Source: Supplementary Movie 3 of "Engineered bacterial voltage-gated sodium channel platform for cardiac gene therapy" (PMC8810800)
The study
The authors express h2SheP, a codon-optimized bacterial sodium channel, in heart muscle cells with viral vectors and test what it does to electrical excitability and conduction in culture, in computer models and in mice.

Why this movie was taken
It belongs to the tests on neonatal rat ventricular myocyte (NRVM) monolayers containing fibroblasts, grown as a model of fibrotic heart tissue. The paper compares untransduced, GFP-lentivirus and h2SheP-lentivirus monolayers; exactly which are shown, and in what order, is unsure beyond the in-frame labels, but an h2SheP one is included. Each monolayer was stained with the voltage dye Di-4-ANEPPS and recorded at 37 °C with a hexagonal array of 504 optical fibres (20 mm across, 750 µm resolution, 2.4 kHz). Blue is resting tissue, red is activated tissue. The printed clock is seconds since recording began. The pulse sign marks the pacing electrode; white flashes mark pacing pulses. Induction trials used trains of 15 rapid pulses; the h2SheP example was paced at 10 Hz from the bottom. A title card comes first.

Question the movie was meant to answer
How does electrical activity spread through these monolayers during and after rapid point pacing, and does it differ between groups?

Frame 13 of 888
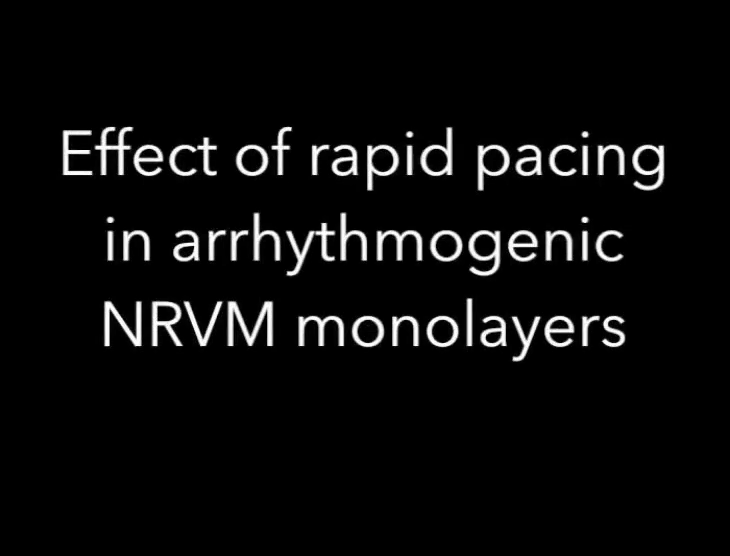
The system is a sheet of neonatal rat ventricular myocytes with fibroblasts among them, a culture model of fibrotic heart muscle. In such sheets a stimulated myocyte opens its sodium channels and depolarizes. Current then passes through gap junctions to bring its neighbours to threshold, so excitation travels as a wave, followed by a refractory tail while sodium channels recover from inactivation. Fibroblasts are known to act as obstacles or, when coupled, as electrical loads that can partly depolarize myocytes, leaving fewer native sodium channels available and the wave with less current to spare.

Rapid pacing tests that reserve. If a pulse meets tissue that has recovered unevenly, the front can block in one place, pass in another, and curl back as self-sustaining reentry. h2SheP, a bacterial sodium channel that in other work stays available at more depolarized potentials than native cardiac channels, should add inward current and make such block less likely; whether it does here is the question.

No tissue is visible yet: the frame is a title card calling the monolayers "arrhythmogenic", which states the authors' expectation. The Di-4-ANEPPS recordings must show whether waves follow each pulse, break, or persist after pacing stops.

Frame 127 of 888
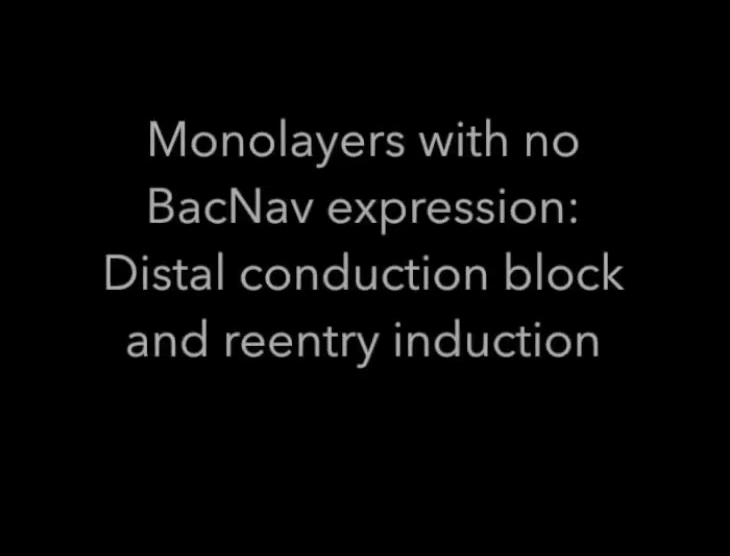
The monolayers about to appear lack BacNav, the bacterial sodium channel, so their myocytes must carry each paced wave on native sodium current alone. No tissue is visible yet. The caption announces "distal conduction block and reentry induction", which is the authors' summary and still has to be seen in the voltage recordings; it also leaves open whether these sheets are untransduced or GFP-transduced.

"Distal" block means that tissue close to the electrode captures the pulse but the wave dies farther out. That would point away from simple failure of the stimulus and toward propagation failing where myocytes have recovered less, or where fibroblasts probably drain more current than the front can supply. Block alone would only silence the far tissue. Reentry also needs the block to be one-sided, so that a broken front can go round and return once the blocked cells recover. The decisive evidence would be a wave that keeps circulating after the last pulse.

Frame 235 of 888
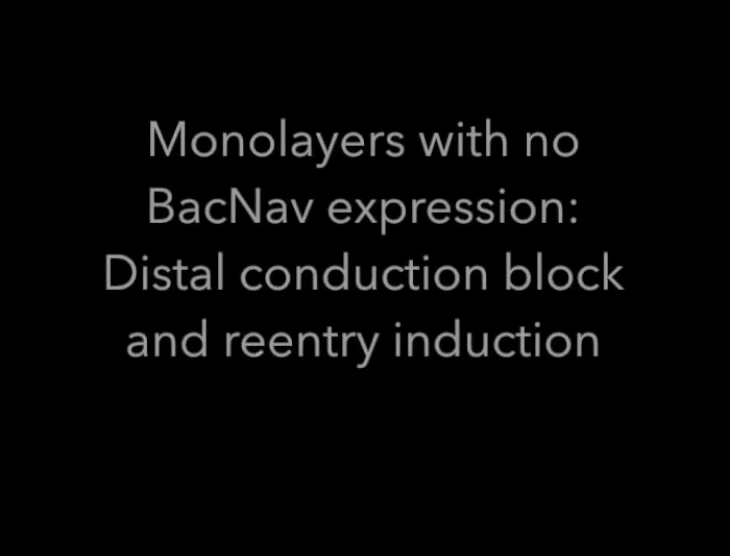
The monolayers have still not been shown: the same caption is on screen, so this interval adds no evidence about how myocytes lacking BacNav conduct. Nothing about block or reentry can yet be credited to the tissue.

When the recording begins, the first few paced beats will be the useful baseline. If early waves cross the whole sheet and later ones fail, the myocytes are coupled well enough to conduct, and the failure would probably reflect sodium channels and action potentials that do not recover fully between rapid pulses. If the far tissue stays at rest from the very first pulse, a fixed obstacle, such as a fibroblast-rich patch or poor gap-junction coupling, becomes more likely. The voltage dye reports membrane potential only, so it can separate these patterns but cannot directly identify the channel or cell responsible.

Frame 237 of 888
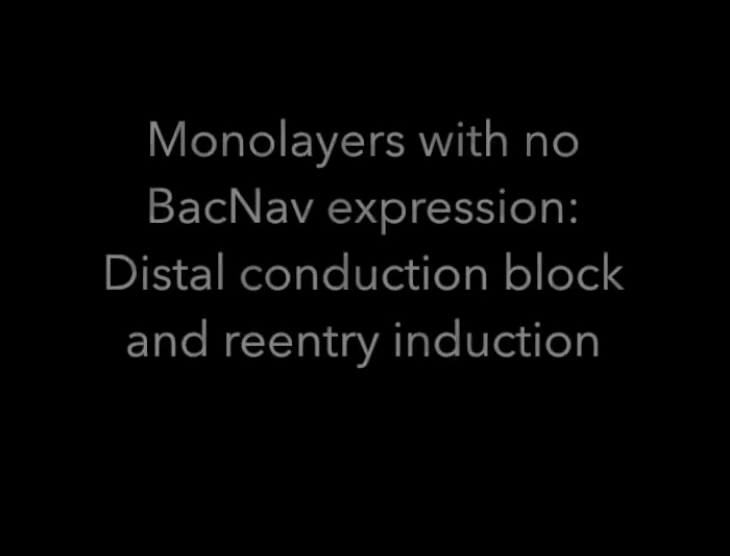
The myocyte sheets have still not been shown. Only the caption is present, now fading out, so this interval says nothing about how tissue without BacNav conducts, and block and reentry remain the authors' claims. The fade is an editing transition and does not report any change in membrane potential.

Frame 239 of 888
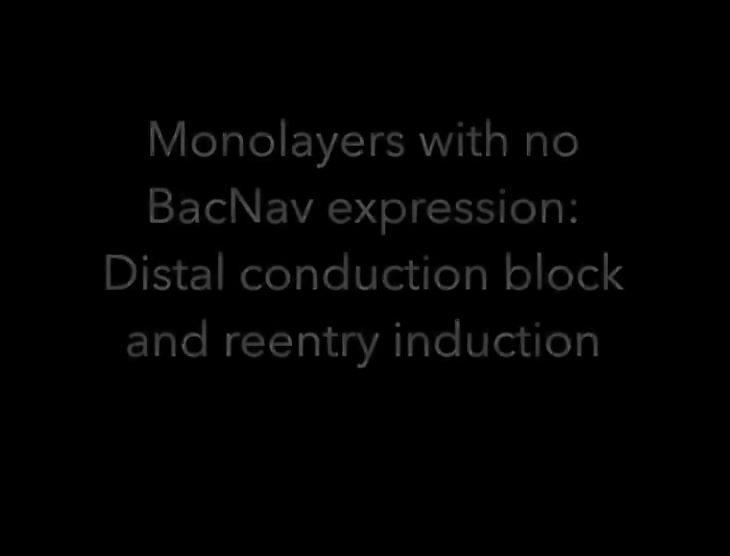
The myocyte sheets are still out of view: only the caption remains, now almost faded out, so this interval adds nothing about how tissue without BacNav conducts. Whether its paced waves reach the far side, block, or turn back into reentry is still untested by the recording.

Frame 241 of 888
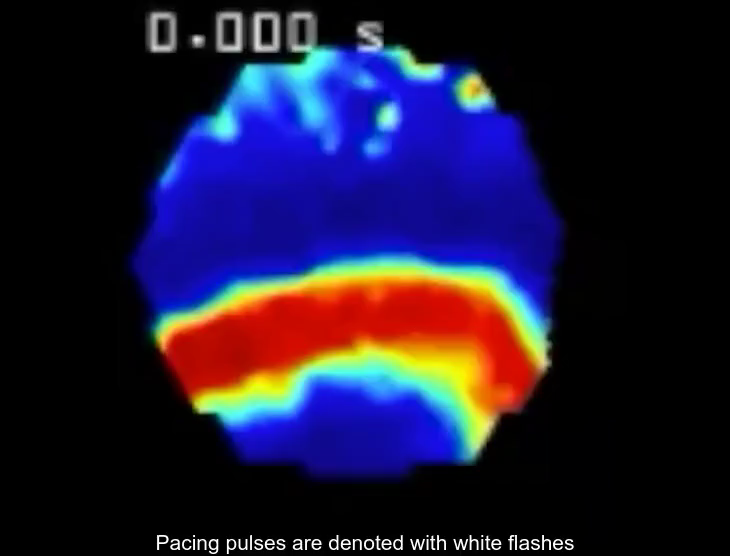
The myocytes are carrying an action potential as a continuous wave: a depolarized band spans the sheet, so without BacNav they can support a broad front, at least in the half nearer its apparent source. The front bows toward the upper tissue and its leading edge is sharper than much of the trailing one, so the wave is probably heading that way from a source near the bottom; motion is not yet visible. Behind it the myocytes have already repolarized. The activated band is only about 4–5 mm deep in a 20 mm sheet, a short wavelength that leaves room for reentry if a front breaks.

At the far edge, small patches read as partly depolarized. They could be the unrecovered tail of an earlier wave, fibroblast-loaded tissue, or weak dye signal.

The wave is already under way at 0.000 s with no flash visible, so the recording may not include the first paced beats I hoped to use as a baseline.

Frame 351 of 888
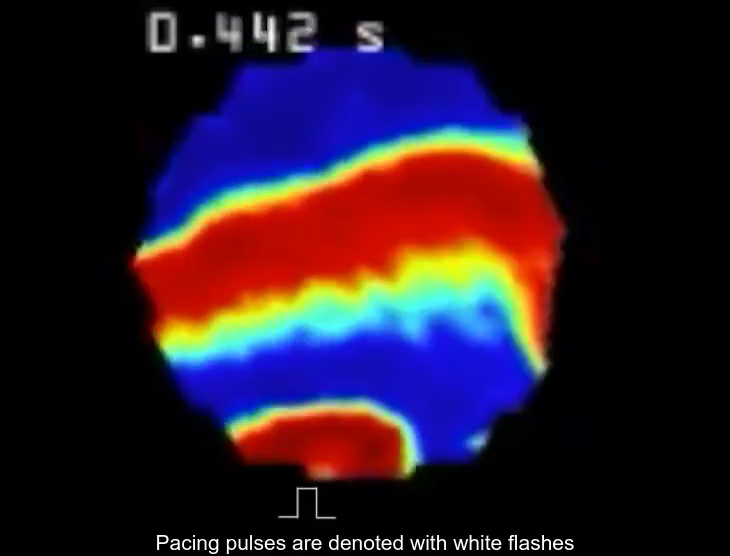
The myocytes are following the pacing train without block so far. Flashes mark pulses near 0.016, 0.148, 0.270 and 0.393 s, about 8 Hz, and each is followed by a wave from the bottom electrode within roughly 20 ms. Three waves, counting the one already under way at 0.000 s, have now reached the far side on native sodium current alone; a fourth is about three-quarters across, with a fifth just launched behind it. The fronts travel at roughly 9–10 cm/s. That is slow for healthy NRVM sheets, consistent with rapid pacing and fibroblast loading, though the movie cannot separate these.

The train is eroding the safety margin. The left part of the front falls further behind the right on each beat, from about 10 to 35 ms at mid-sheet, and the myocytes beside the electrode are less fully repolarized at the fourth pulse than at the second. Fronts stay smooth while tails are ragged, and myocytes at the far edge and lower lateral margin repolarize late, probably from later arrival plus local differences in action potential duration or coupling. The far-edge patches at 0.000 s were most likely such a tail, since this region later repolarizes to rest.

These beats do provide the baseline I feared was missing: the far tissue can conduct, so later block there would not reflect a fixed obstacle alone.

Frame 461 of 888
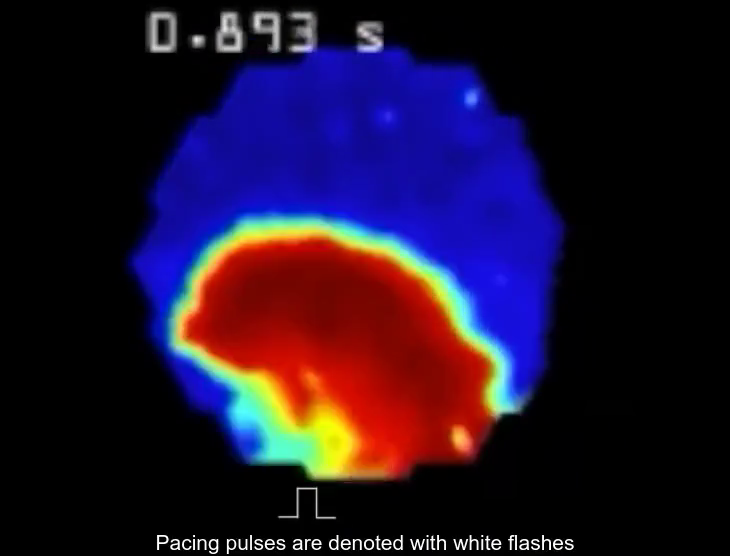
The myocytes have lost one-to-one conduction: the front launched by the pulse flashed near 0.52 s broke, and its surviving limb has completed a first reentrant turn. By 0.598 s that front is pinched about 2 mm from the electrode, and it splits in two. The left limb lags, creeps only about 4 mm out, and dies at the left margin by about 0.68 s. The myocytes just ahead of it had already repolarized, so the block probably reflects sodium channels that recover later than the voltage does. Left-side tissue had also rested slightly less than the right before the preceding waves, about 60 against 70 ms.

The right limb conducts on toward the far edge while its free end curls left through the middle of the sheet, reaches the left margin by 0.745 s and runs down it. There the blocked myocytes, now rested, fire again. The wave is back in the lower-left corner by 0.811 s and spreads up and rightward past the electrode by 0.893 s, leaving a recovering tail behind it.

This is one-sided block within millimetres of the electrode, not at the far edge I had stressed. Fibroblast loading may contribute but is not resolved. At the earlier rhythm another pulse was due near 0.645 s, but no flash follows the one near 0.52 s, so this turn needed no stimulus.

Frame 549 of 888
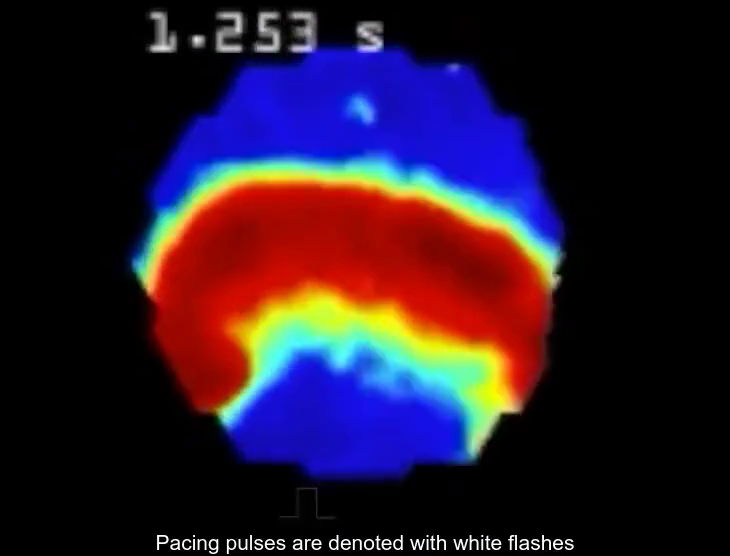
The myocytes are now sustaining a rotating wave without stimulation: its left limb repeatedly curls down and around into lower-left tissue that has recovered, re-exciting it while the far sheet is still depolarized (0.966 and 1.122 s). Rotation is counterclockwise. Turns recur about every 155 ms near the electrode and 170–175 ms over much of the sheet, slower than the earlier train at about 125 ms. No flash appears in this interval, so these activations are reentry and not renewed capture; by 1.253 s the tissue has been active for about 0.73 s since the last marked pulse.

At roughly 11 cm/s, one turn covers only about 18 mm. The circuit is therefore probably a compact loop in the lower left, with the far region activated as a side branch. Similar far-edge patches repolarize last in successive turns, suggesting stable local differences, but they rest before the next front and do not block it.

The rotating waves conduct slightly faster than the last paced beats, and myocytes stay depolarized for about 70 ms against 50–60 ms. The longer interval between beats probably allows fuller recovery of sodium channels and a longer action potential.

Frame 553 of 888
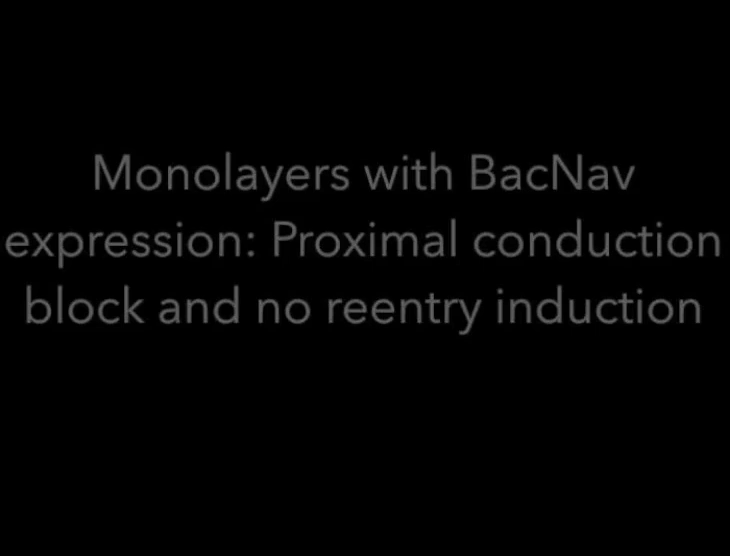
The first sheet, without BacNav, leaves view with its rotating wave still active: at 1.253 s a broad front was advancing into rested far tissue. Its myocytes had then been re-exciting themselves for about 0.73 s after the last marked pulse, so the reentry outlasts pacing; the cut comes too soon to show when, or whether, it stops.

The next sheets express BacNav, so their myocytes should add its current to the native sodium current. No tissue is visible yet; "proximal conduction block and no reentry" is the authors' summary. It refines my expectation that BacNav would make block less likely: what may matter is where block occurs and whether it is symmetric. If a pulse dies all around the electrode, no broken front remains to turn back. Stronger sodium current could help every front that escapes to cross completely, while longer refractoriness near the electrode could also stop pulses there. The recording should distinguish failed pulses from partial waves, but not these mechanisms.

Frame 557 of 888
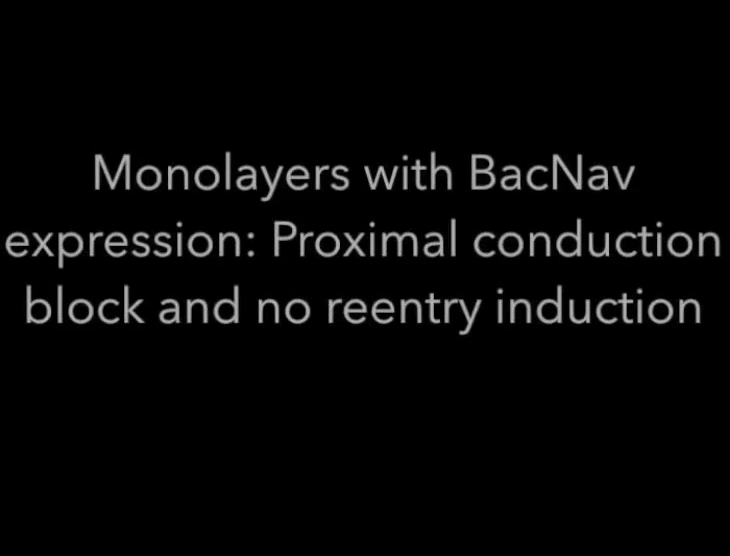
The BacNav-expressing myocytes have not been shown yet: only the caption is present, now fading in, so this interval adds no evidence about how the extra sodium current changes conduction. Proximal block and absence of reentry remain the authors' claims.

One point sharpens the coming comparison. In the sheet without BacNav, the front I saw break did so within millimetres of the electrode, so nearness alone probably does not make block safe; what mattered there was that one limb died while the other conducted on. If BacNav protects these myocytes, a pulse should either fail on all sides of the electrode or launch a front whose limbs both cross the sheet, and the tissue should fall to rest after the last pulse. A lone surviving limb that turns back would count against the claim.

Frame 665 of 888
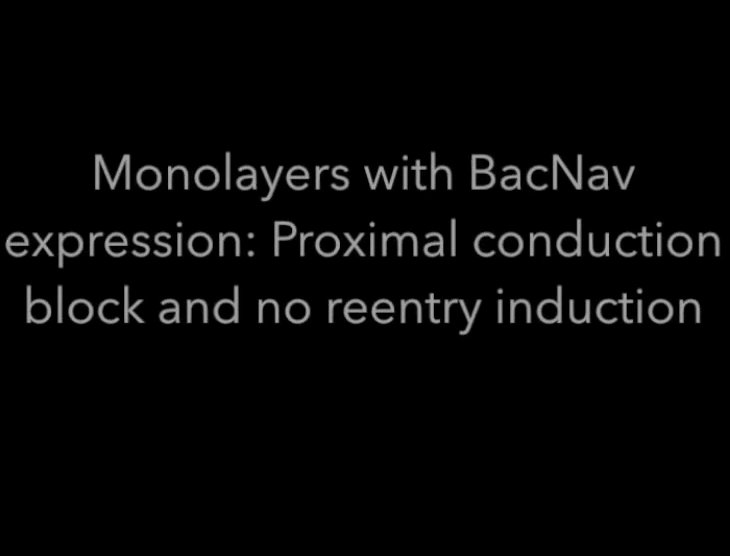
The BacNav-expressing myocytes are still out of view: the same caption held through this interval and is now fading, so there is no new evidence on how the added sodium current affects conduction.

The known pacing rate gives one way to read the coming recording. At 10 Hz the electrode calls for an action potential every 100 ms, faster than the 120–130 ms rhythm I estimated for the first sheet. If whole waves leave the electrode only about every 200 ms, the myocytes beside it are probably skipping alternate pulses because they are still refractory, and the far tissue would get extra time to recover. Front speed is the second measure: waves clearly faster than roughly 10 cm/s would fit a larger inward current, though differences in coupling or fibroblast content between sheets could also contribute.

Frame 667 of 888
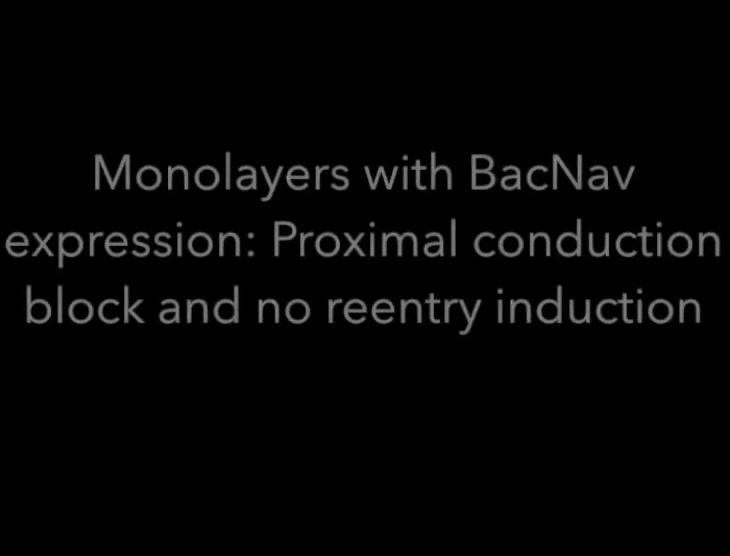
The BacNav-expressing myocytes are still out of view: only the caption remains, fading further, so this interval adds nothing about how the added sodium current affects conduction. The dimming is an editing transition and does not report membrane potential. Whether pulses fail symmetrically beside the electrode, and whether the sheet falls to rest after the last one, is still untested by the recording.

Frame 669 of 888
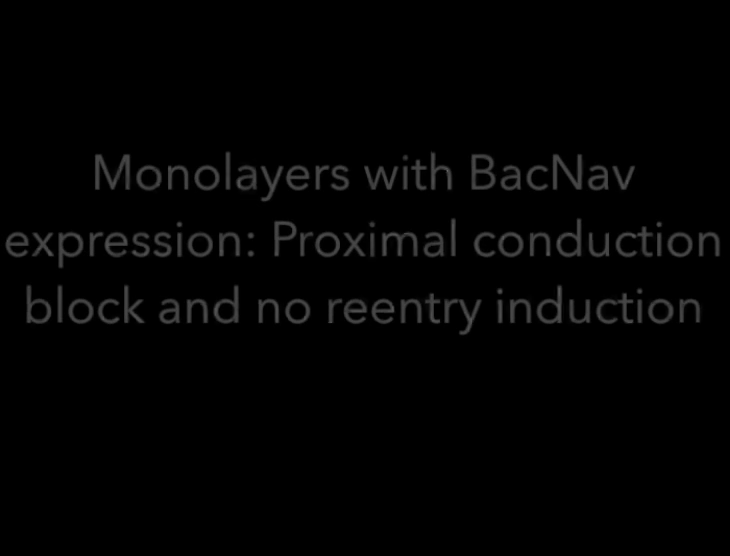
The BacNav-expressing myocytes have still not been shown: the caption is almost gone and no voltage recording has replaced it, so this interval adds no evidence about how the added sodium current affects conduction. Proximal block without reentry remains the authors' claim, to be judged by whether paced fronts leave the electrode whole and the sheet rests after the last pulse.

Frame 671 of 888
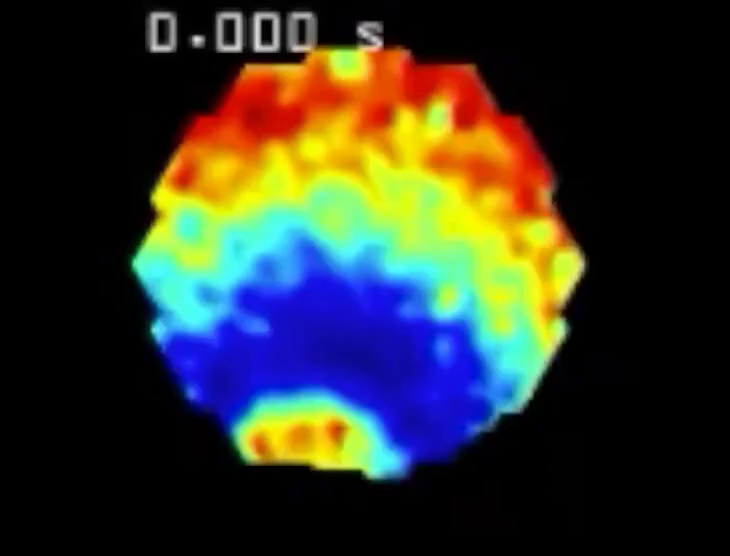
The BacNav-expressing myocytes are conducting: one wave has depolarized the far edge while a new one, about 3 mm deep, sits in tissue next to the presumed bottom electrode. This shows that pulses can leave the electrode here, so any proximal block would have to come later or affect only some pulses. About 7 mm of rested myocytes separates the new front from the old tail, so the front has recovered tissue ahead of it, although its right end looks only partly depolarized.

The far wave's depolarized and recovering tissue spans roughly 10 mm, against the 4–5 mm band first seen without BacNav. That points to a longer wavelength, from faster conduction, longer action potentials or both, leaving less room for a reentrant loop. The fronts are at least 15 mm apart, which would mean about 15 cm/s or more if every 10 Hz pulse captured, but only half that if alternate pulses fail. One frame cannot decide.

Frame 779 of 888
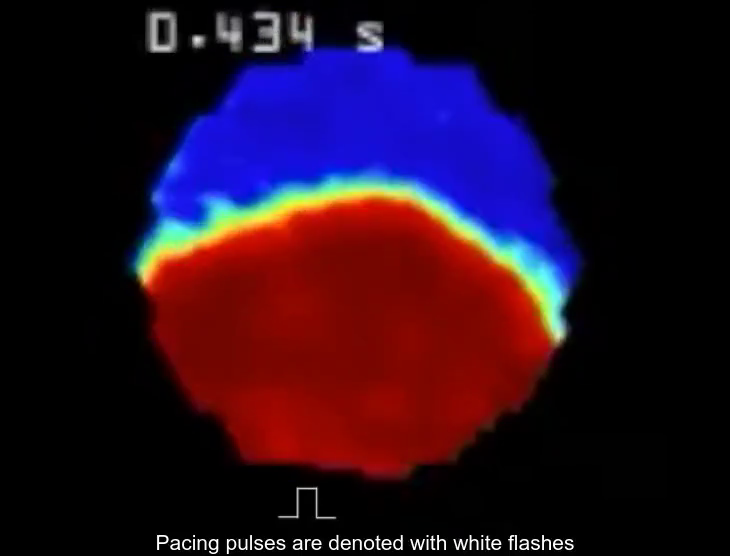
The BacNav-expressing myocytes followed about three waves, then refused a pulse beside the electrode. Fronts travel at roughly 15–17 cm/s and launch about 100 ms apart. Flashes near 0.074 and 0.172 s were each followed by a new front within about 20 ms, so capture was one-to-one at 10 Hz, which settles my earlier doubt about alternate-pulse failure. Recovery was losing ground: by 0.213 s only a narrow, partly repolarized strip separated the new front from the previous tail.

The third action potential near the electrode then lasted about 95 ms, against roughly 75 ms for the one before. The pulse flashed near 0.270 s therefore met myocytes that were still largely depolarized, and no front left them; by 0.360 s one at that speed would have been about 10 mm out. Their sodium channels were probably still inactivated. No partial wave formed, so there was no broken front to turn back.

The near tissue came to rest, the pulse flashed near 0.368 s captured, and by 0.434 s its front spanned the sheet's full width. This supports proximal block so far. The faster conduction than in the first sheet fits added BacNav current, although coupling or fibroblast content could differ. Rest after the last pulse remains to be seen.

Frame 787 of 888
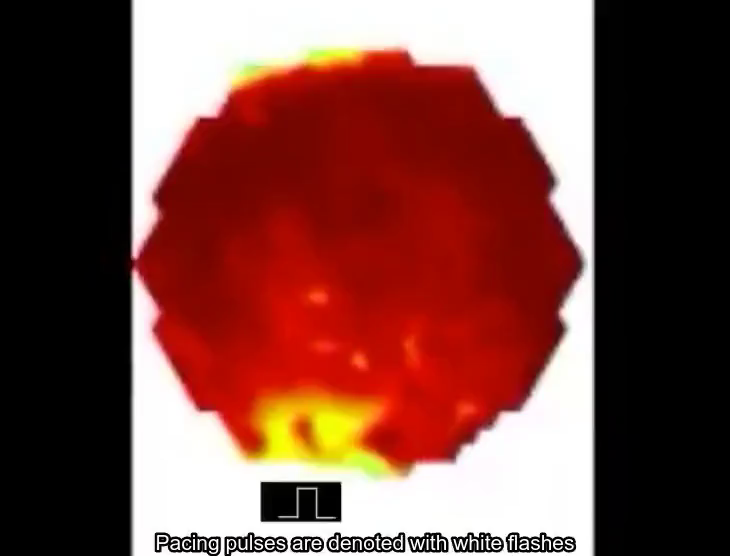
The BacNav-expressing myocytes carry the wave after the dropped beat across the sheet as one unbroken front. It reaches the far edge except for a last sliver still activating on the left. The front covers nearly 5 mm between 0.434 and 0.459 s, about 20 cm/s, faster than the 15–17 cm/s of earlier beats. The extra rest probably let more sodium channels recover.

The white flash then marks a pacing pulse, at about 0.467 s by extrapolation. It finds nearly the whole sheet depolarized, so the wavelength now approaches or exceeds the 20 mm dish and leaves little room for a reentrant loop. Only a patch beside the electrode has begun to repolarize, unevenly. This pulse will probably fail there, as the one near 0.270 s did, though no outcome is visible yet.

The pulses come about 98 ms apart. One near 0.270 s failed and one near 0.368 s captured, so if this one fails too, the myocytes beside the electrode will have begun to capture only alternate pulses.

